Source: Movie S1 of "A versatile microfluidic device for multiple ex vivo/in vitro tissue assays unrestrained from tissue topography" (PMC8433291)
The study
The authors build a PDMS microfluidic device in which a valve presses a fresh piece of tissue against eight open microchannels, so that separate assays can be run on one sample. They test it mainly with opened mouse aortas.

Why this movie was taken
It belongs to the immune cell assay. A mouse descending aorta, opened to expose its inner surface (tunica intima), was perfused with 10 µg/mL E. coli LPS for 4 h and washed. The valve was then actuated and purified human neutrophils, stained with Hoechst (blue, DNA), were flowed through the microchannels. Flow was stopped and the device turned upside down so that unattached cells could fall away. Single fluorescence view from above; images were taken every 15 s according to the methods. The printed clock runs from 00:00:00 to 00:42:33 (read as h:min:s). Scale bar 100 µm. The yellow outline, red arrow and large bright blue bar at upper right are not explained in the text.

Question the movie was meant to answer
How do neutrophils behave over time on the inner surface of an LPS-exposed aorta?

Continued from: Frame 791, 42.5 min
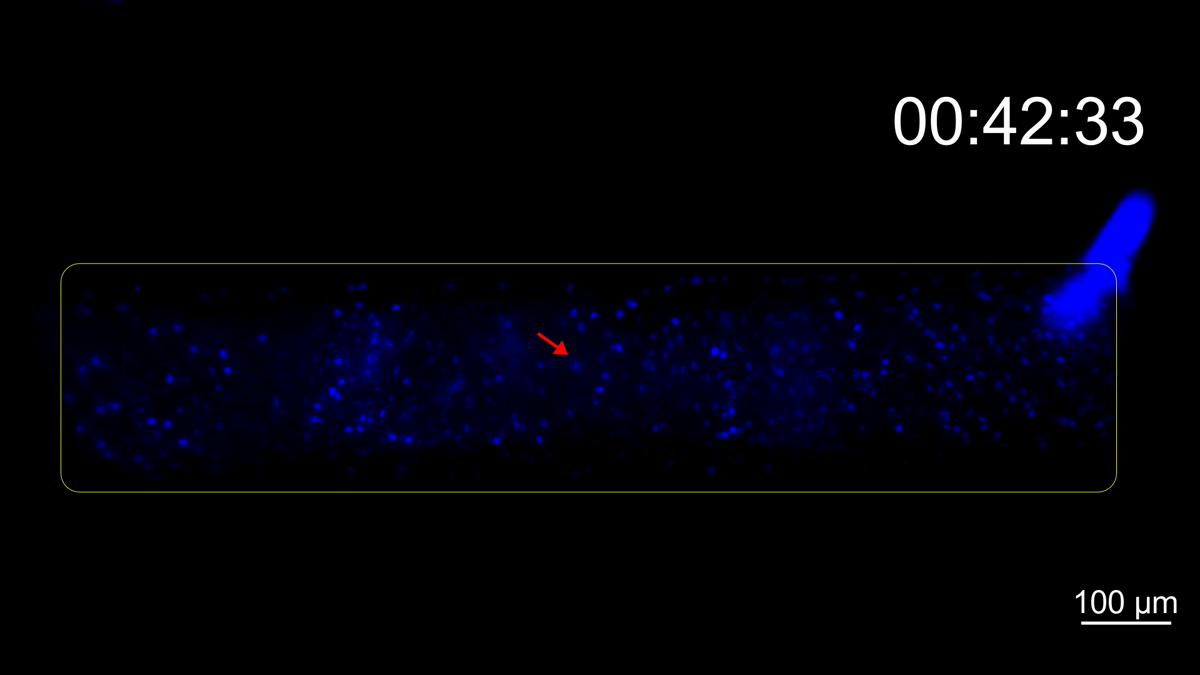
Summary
On LPS-exposed aorta, human neutrophils stay attached and many wander locally in short bouts. From other work, LPS induces selectins, ICAM-1 and chemokines. Neutrophil β2 integrins then anchor the cell, while a Rac-driven actin front and a contractile rear move it; none of these is visible here. At 00:00:00 hundreds of Hoechst-stained nuclei lie along the channel. They behave as two groups. Of about 77 strongly stained nuclei followed throughout, 35 move more than 5 µm at some time. Of about 205 fainter, rather evenly spaced nuclei, only 7 do. The strongly stained ones are probably the neutrophils; many of the faint ones may be aortic cells that took up dye.

By 6:35 one of an overlapping far-end pair has left its partner by 15-20 µm. Advances of about 10-13 µm appear around 16:26-21:02, 25:38-32:13 and 32:13-36:48, including one cell that reverses and one that covers about 12 µm in about a minute. Mobile nuclei step at about 2 µm/min throughout, but the steps largely cancel, leaving a median net shift near 5 µm. The dense patches persist to 42:33.

Shared drift is only about 2 µm over the whole movie and 1 µm from 25:38 to 36:48, too small to explain these moves. Stationary strongly stained nuclei dim by about 15%; the arrowed one loses about half its signal, nearly all after about 22 min.

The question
The movie answers this partly. On the exposed intima, neutrophils remain attached with flow stopped, and nearly half of the probable neutrophils reposition, intermittently and without an evident shared goal, swarming or mass loss. The best evidence for crawling is the early separation of the far-end pair, the reversal around 16:26-21:02, and two neighbours moving in opposite directions in 25:38-32:13. Their displacement grows with time much like a random walk, with little lasting persistence. Net progress is slower than the roughly 10 µm/min reported in inflamed mouse venules [PMC4007766], although brief bursts reach that speed.

Transmigration is not shown. The arrowed nucleus fades more than most, so bleaching alone is a poor explanation, but there is no depth information or endothelial marker. Without an untreated aorta, dependence on LPS is untested, as is resistance to flow.

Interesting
1. Two classes of nuclei: strong staining goes with movement, faint staining with complete immobility. I am confident of the difference and moderately confident that the faint set includes aortic cells. Staining neutrophils with a cytoplasmic dye or human CD66b, with CD31 for endothelium, would test it. It matters because counting every nucleus as a neutrophil would overstate arrest.

2. Among strongly stained neighbours, one crawls while the next stays put or goes the other way. Differences in integrin activation, neutrophil state or local ligand could cause this. Tracking with ICAM-1 staining, with and without β2-integrin or ICAM-1 blockade, would test it. Mouse ICAM-1 is reported to bind human LFA-1 [PMC5742583], so this pair could work here.

3. Some crowded regions carry a diffuse glow from the start. It could be elastin autofluorescence, deeper nuclei or, less likely without visible growth, extracellular DNA traps. Confidence in any cause is low. Confocal stacks, an unstained aorta and DNase treatment would separate them.

4. Crowded cells do not visibly swarm. Close pairs can separate, although in the dense patch one cell leaves a partner, joins an adjacent pair and stays. Relay signals such as LTB4 may be weak or absent without a focal injury. I am moderately sure of the absence over 42 min. A local LTB4 source or sterile injury would test whether these cells can converge.

